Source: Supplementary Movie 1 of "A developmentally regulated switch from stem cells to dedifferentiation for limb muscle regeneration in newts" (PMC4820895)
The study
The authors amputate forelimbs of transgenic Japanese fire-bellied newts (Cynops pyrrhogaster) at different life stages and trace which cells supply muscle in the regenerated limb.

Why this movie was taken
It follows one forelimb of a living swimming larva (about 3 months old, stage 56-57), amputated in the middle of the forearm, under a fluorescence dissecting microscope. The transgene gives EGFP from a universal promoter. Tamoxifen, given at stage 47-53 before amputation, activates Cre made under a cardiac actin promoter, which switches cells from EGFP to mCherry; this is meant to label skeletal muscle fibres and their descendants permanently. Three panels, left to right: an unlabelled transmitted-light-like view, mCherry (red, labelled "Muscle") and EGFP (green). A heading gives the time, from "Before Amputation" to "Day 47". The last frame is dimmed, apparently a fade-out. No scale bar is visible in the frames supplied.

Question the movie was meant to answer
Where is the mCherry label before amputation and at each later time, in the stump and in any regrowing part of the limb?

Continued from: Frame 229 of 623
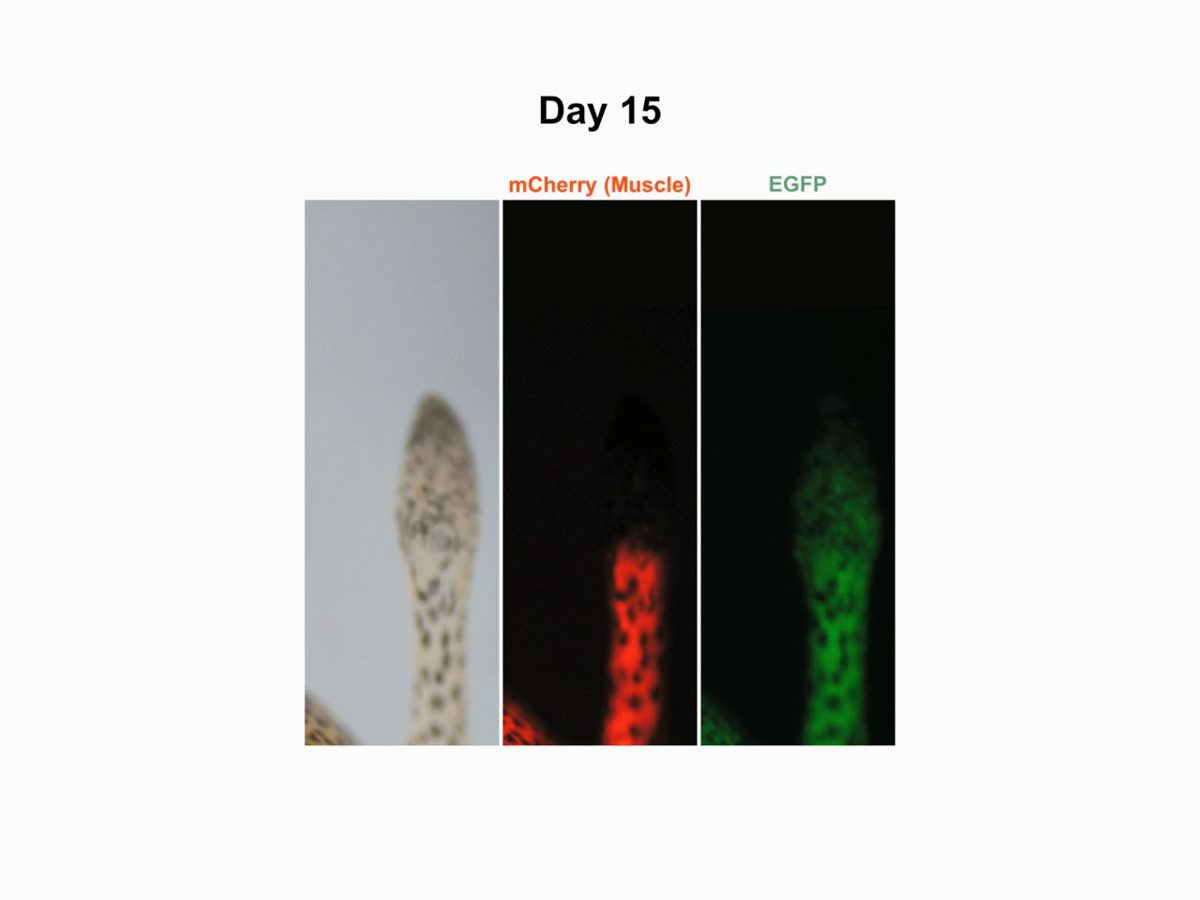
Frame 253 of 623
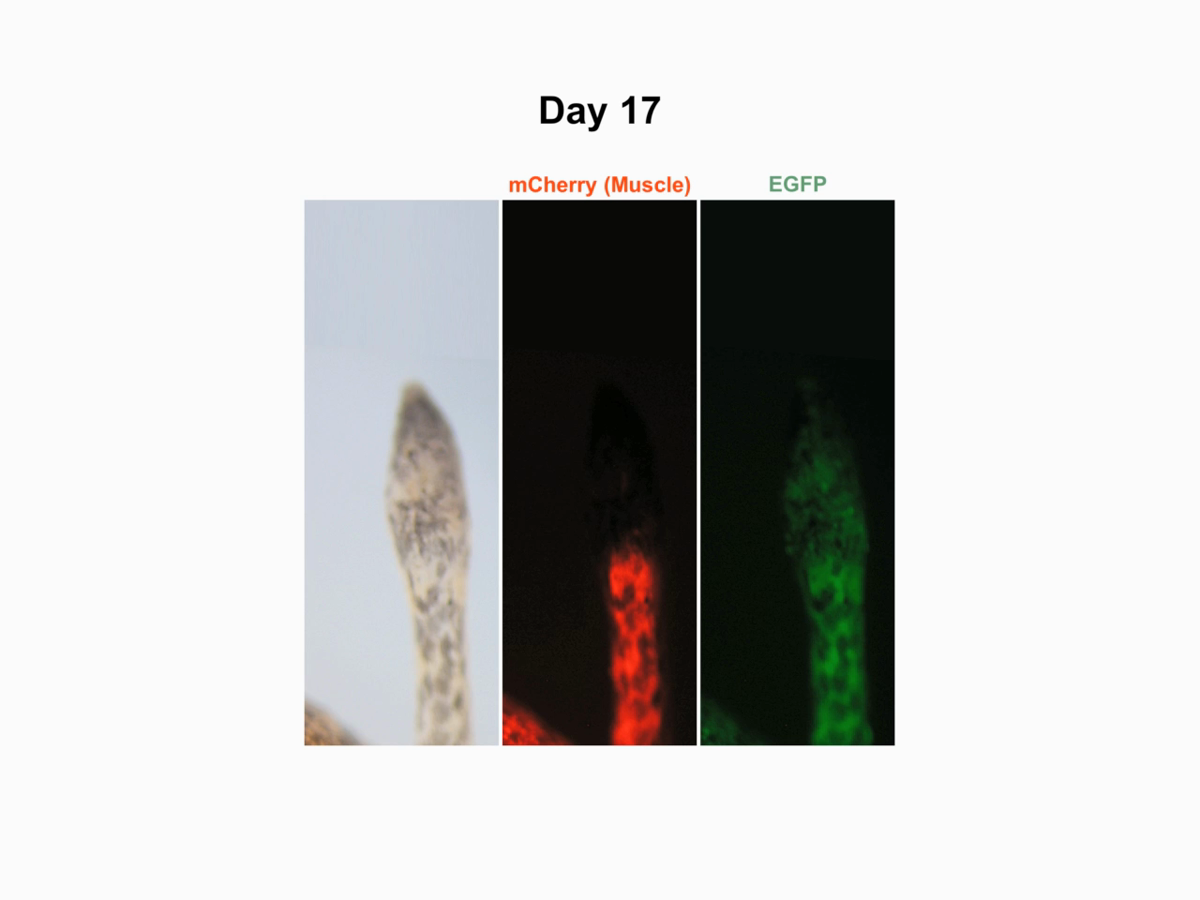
The blastema keeps growing outward, but slowly: the tissue beyond the labelled muscle gains roughly a tenth in length, nearly all between days 16 and 17. The cone becomes more pointed and leans to one side while its base keeps its width, as expected if cells are added mainly near the tip, although a small tilt of the limb could account for part of this. A small pale point now tops the dusky cone and carries a trace of EGFP; it may be thickened wound epidermis, which in other salamanders keeps the progenitors beneath it dividing.

The mCherry front has not followed. It stays at the bulb's base. One faint streak, far dimmer than the stump, lies about a forearm width beyond it and over a yellowish skin patch, so autofluorescent pigment cells are a likelier source than labelled fibres, though a few labelled cells cannot be excluded. Melanophore spots along the stump look broader and greyer, perhaps from pigment dispersing, yet mCherry there remains strong. Pigment alone is therefore unlikely to hide abundant labelled muscle in the bulb, though the denser cone is less certain.

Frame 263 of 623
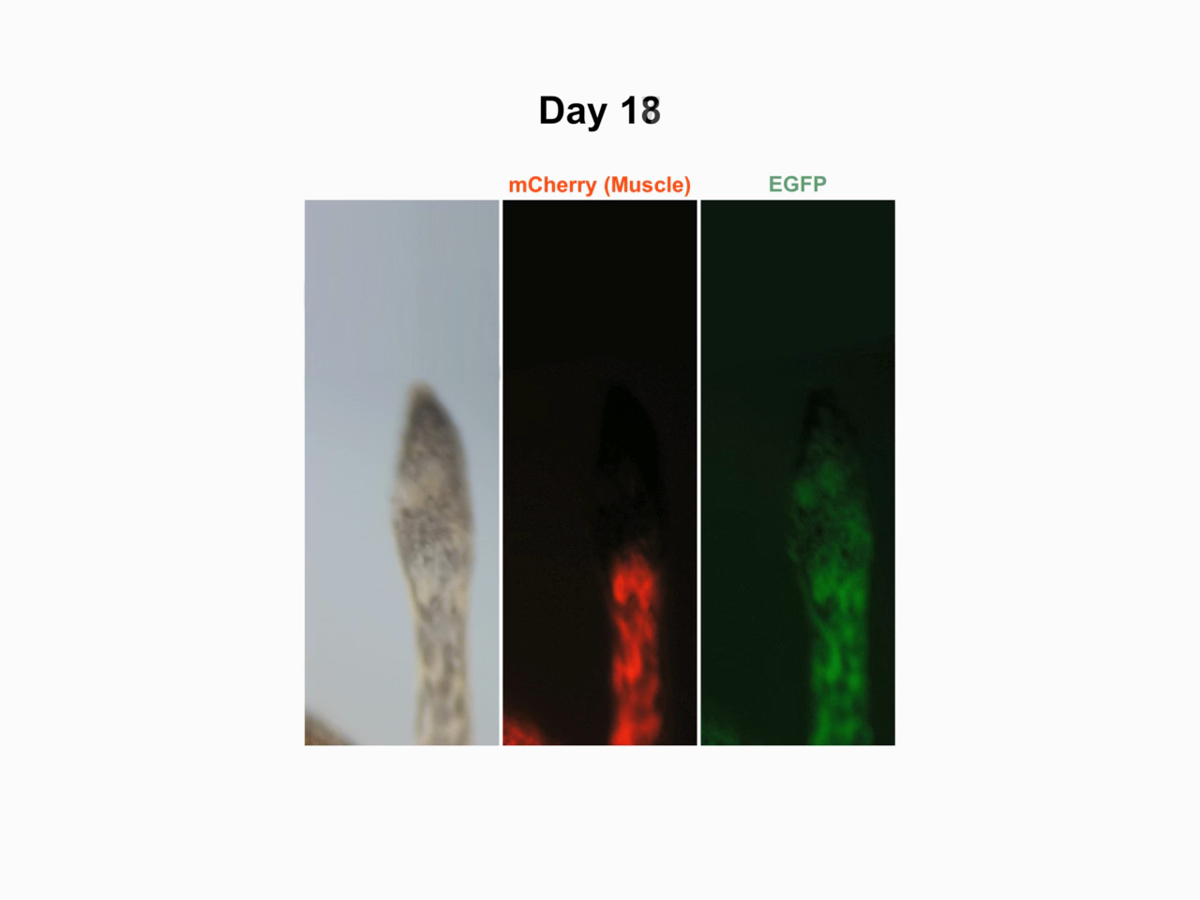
The blastema hardly lengthens between days 17 and 18: the distance from the labelled muscle to the tip stays about the same, and the cone keeps its pointed, leaning shape. Progenitors may still be dividing, since one day's growth at the recent slow pace would be hard to see, and packing or rearrangement of cells could add tissue without length.

The mCherry front holds at the bulb's base, still strong in the forearm. The faint streak beyond it keeps its place but weakens in this softer-focused view and has not spread, so it gives no support for labelled descendants multiplying in the bulb. EGFP persists in patches through the bulb, showing living unconverted cells there, but the cone's end is darker than its surroundings in both fluorescent views, and EGFP at the pale point is no longer distinct. Dense or pigmented tissue probably blocks light at the tip, so missing mCherry remains more convincing in the bulb than in the cone.

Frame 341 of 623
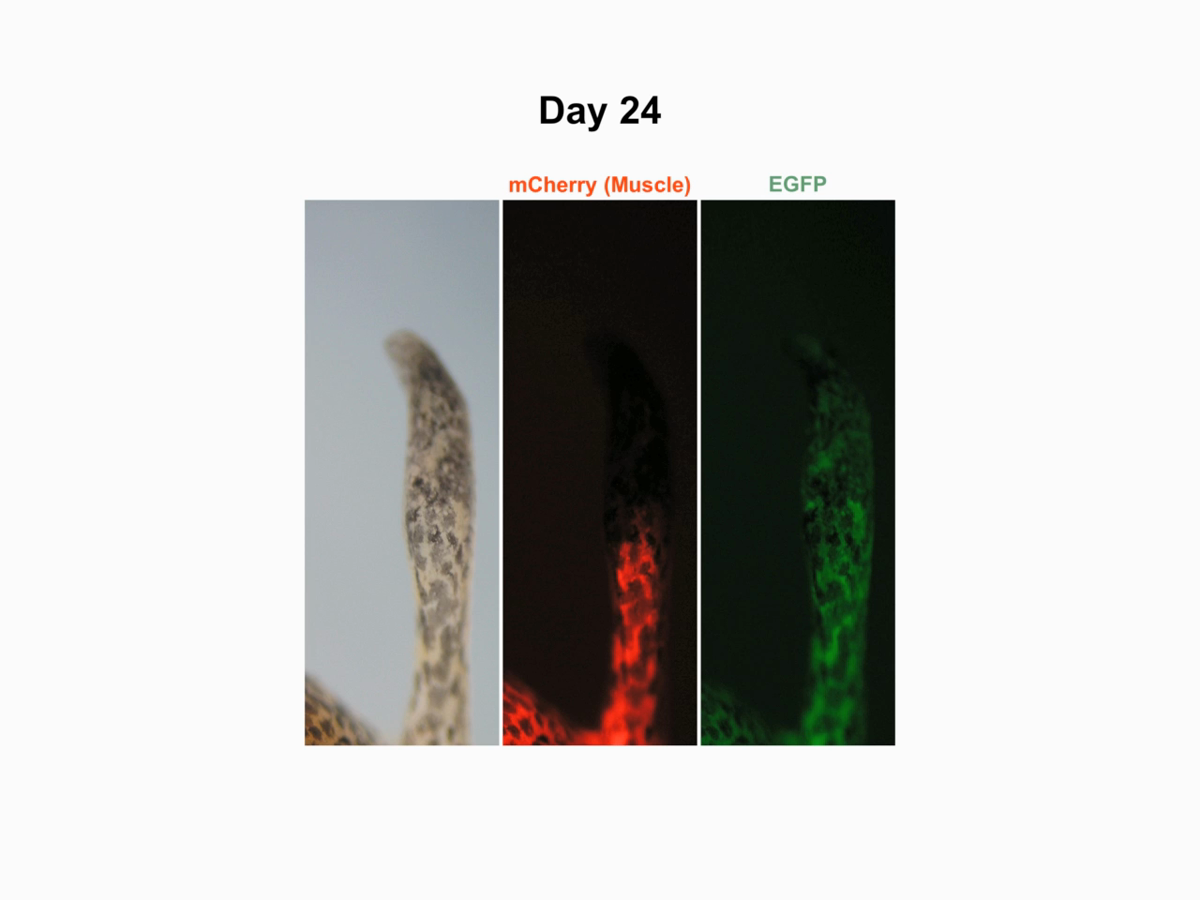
The blastema is lengthening again and probably starting to shape a hand. The tissue beyond the labelled muscle gains roughly a fifth in length over six days, in two steps: one between days 18 and 19, another by day 24, with the reach static or slightly shorter between as the tip curls to one side. The swollen shoulders blend into a smoother limb outline. In other salamanders the blastema flattens into a paddle before digits appear; here the pale tip is blunt, and on day 23 it looks faintly two-lobed, with two weak EGFP spots, so the first two digits may be taking shape, although the lobes are no longer clear on day 24.

Melanophores now dot the outgrowth almost to this tip. They compact on days 19, 22 and 23, opening clear skin between them, yet strong mCherry ends within the large-spotted skin of the old stump, roughly half a forearm width short of the small, crowded spots that cover the regenerate. Only a weak tapering wedge enters that gap, probably recoiled or tapering fibre ends. EGFP shows between the pigment spots through much of the former cone, so light does escape from it. Abundant labelled muscle there is unlikely, although the dim tip and sparse labelled cells remain uncertain.

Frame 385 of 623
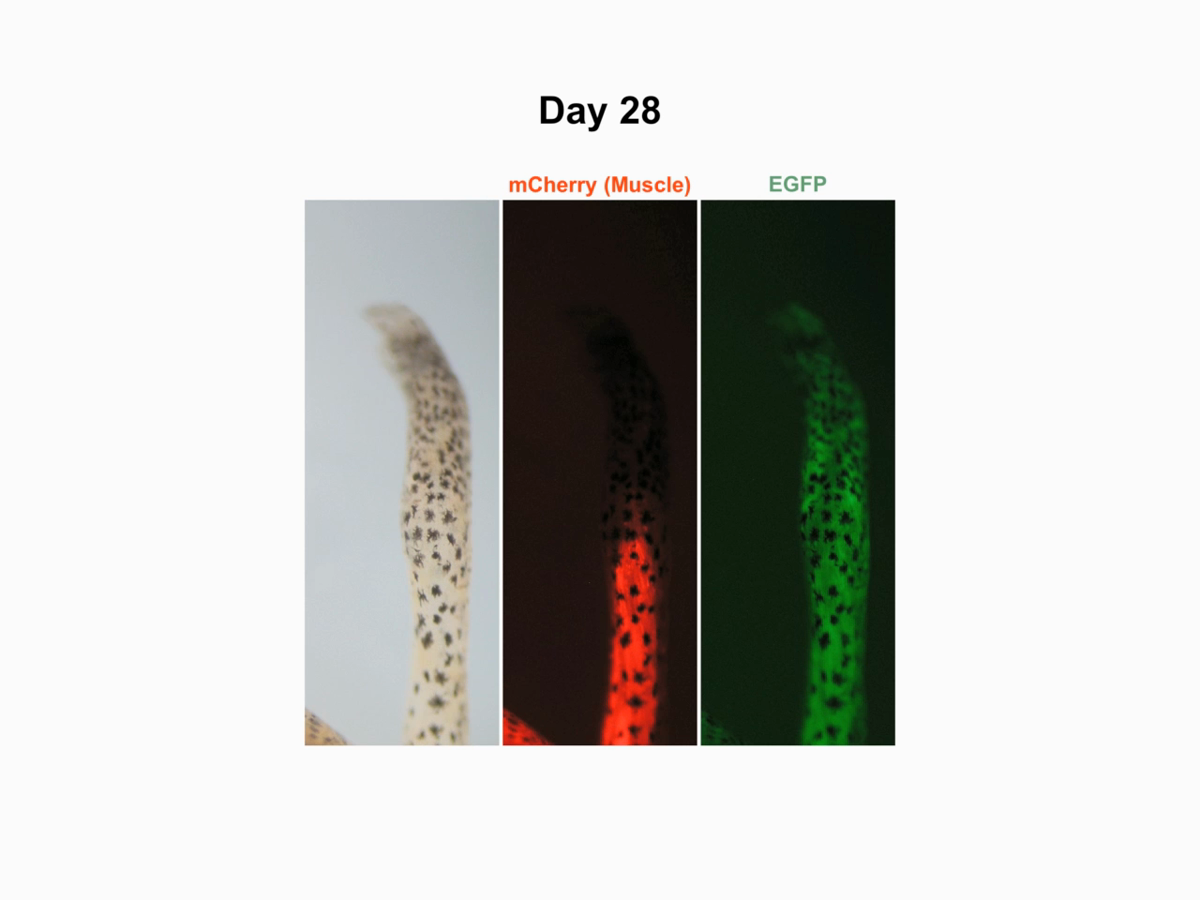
The regenerate keeps lengthening and is probably shaping its hand. Tissue beyond the labelled muscle gains a little over a tenth in length, mostly after day 26, and the curved tip broadens. By day 27 a small pale bump projects from its inner edge and remains on day 28, so it is probably an early digit bud, although it could be the rim of a paddle seen edge-on.

By day 28 the melanophores have pulled their pigment into small, separate dots. Stump mCherry now looks almost continuous and EGFP shines through most of the outgrowth, including the pale tip, with a dim band just behind it. Strong mCherry still stops in the large-spotted stump skin, with a narrow weak strand continuing toward the edge of the regenerate. Pigment is now a poor explanation for its absence farther out, though EGFP may come mainly from skin. The switch is permanent in each nucleus that has undergone it, so if many fibre-derived cells had entered the outgrowth, a visible share should be marked; unswitched fibre nuclei would give unmarked cells. Any contribution is still below detection, and whether unlabelled muscle is forming cannot be seen.

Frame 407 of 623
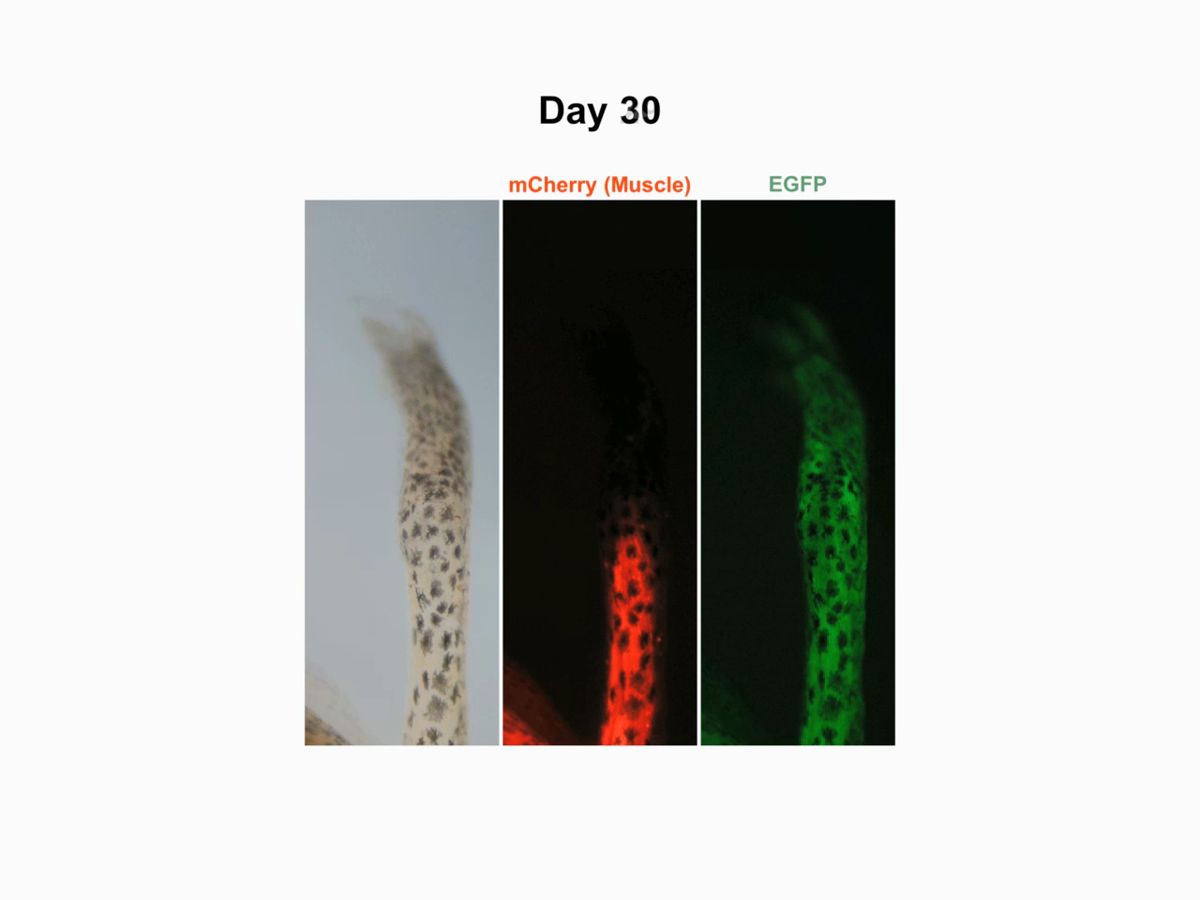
The regenerate is now separating its first digits. On day 29 the curved tip already ends in two unequal points with a shallow notch, and on day 30 it shows two pale prongs with a deeper cleft, followed by similarly divided EGFP streaks; the pale bump on the inner edge persists below them. In larval newts the two most anterior digits extend first from the regenerating hand (PMC4918474), which suits this pair. Digit condensations probably form while the tissue between them grows more slowly. A turn of the limb and a faint overlapping day 29 image exaggerate how suddenly the cleft deepens. The outgrowth gains little or no length, which suits a shift toward patterning.

Melanophores spread their pigment by day 30, breaking up stump mCherry, but the muscle front has not advanced. A few tiny mCherry-channel specks lie beyond it and along the stump's edge; they could be isolated labelled cells or debris, but autofluorescent skin cells are also plausible. The forming hand shows no detectable labelled muscle.

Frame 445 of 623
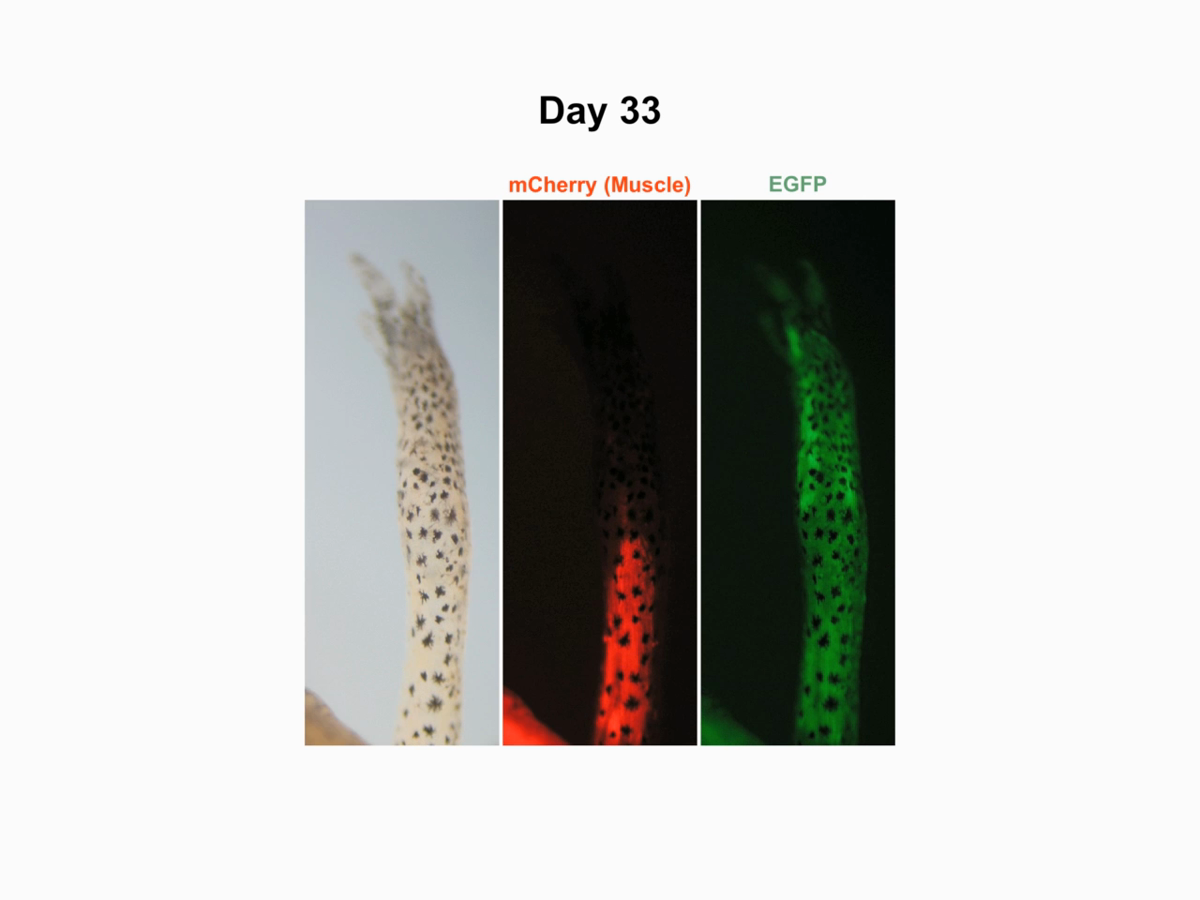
The regenerate is now building digits. The two prongs lengthen into separate, narrow digits, and the pale bump on the inner edge grows by days 32 to 33 into a short projection, also seen with EGFP, which is probably a third digit. In larval newts two digits extend before the third (PMC4918474), which would explain the unequal lengths. Tissue beyond the labelled muscle gains about a quarter in length, mostly after day 31, through digit growth and some straightening of the curved tip.

From day 31 EGFP between the pigment spots is brighter in the new forearm than in the stump, reversing the earlier order. Unconverted new tissue could cause this, but so could thinner pigment, skin or focus.

The melanophores compact by day 33, yet the strong mCherry front holds its place. A narrow weak strand just past it lies in old stump skin and could be a few labelled fibre ends or scattered light, and a very faint spot lies farther out along one edge of the new forearm. Dark digits say little, because the original digits carried little label; the regenerated forearm and palm are the real test, since those regions were labelled before amputation. They remain almost free of mCherry, so any new muscle there probably comes mainly from unlabelled cells, but its presence is not visible.

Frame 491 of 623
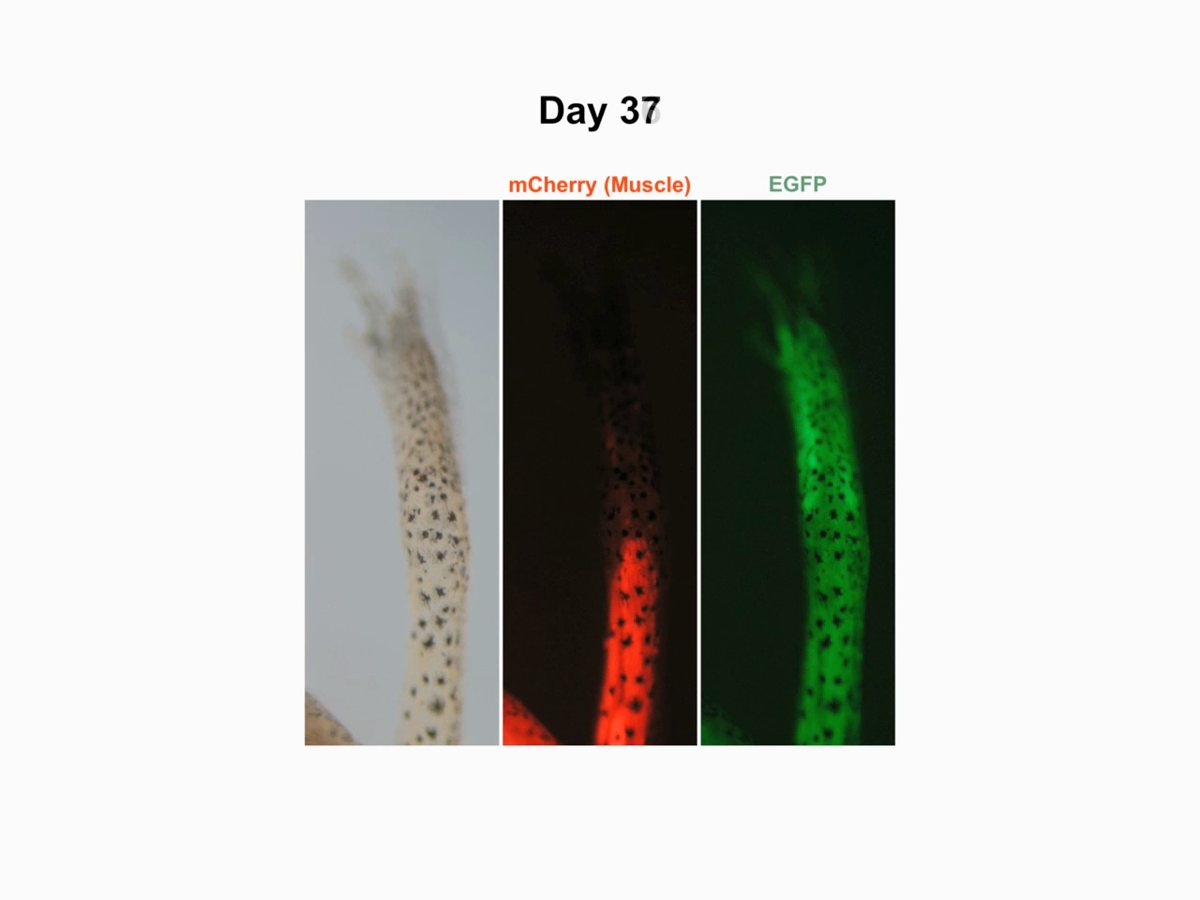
The regenerate is now consolidating its hand more than lengthening. Three unequal digits remain recognisable, and the reach beyond the labelled muscle rises slightly to day 36 but is back near its day 33 value on day 37, as expected from posture. The tissue is probably differentiating skeleton and soft tissue within the new forearm and palm.

The strong mCherry front holds its place, and the narrow strand just past it persists. The new event is a small mCherry patch inside the new forearm, along one edge and about one and a half forearm widths beyond the front. It is barely there on day 34, clearer on day 36, and by day 37 reaches roughly a quarter of stump brightness. Equally bright EGFP elsewhere in the forearm has far less mCherry, so leakage from EGFP alone is unlikely; a few labelled fibre-derived cells or an autofluorescent spot fit better, and the compact pigment of day 37 helps to reveal it. A digit tip glows in both channels on day 35 only, where the unlabelled view shows a hazy yellowish blob, so that flash is probably debris. A substantial contribution from labelled muscle is still not evident.

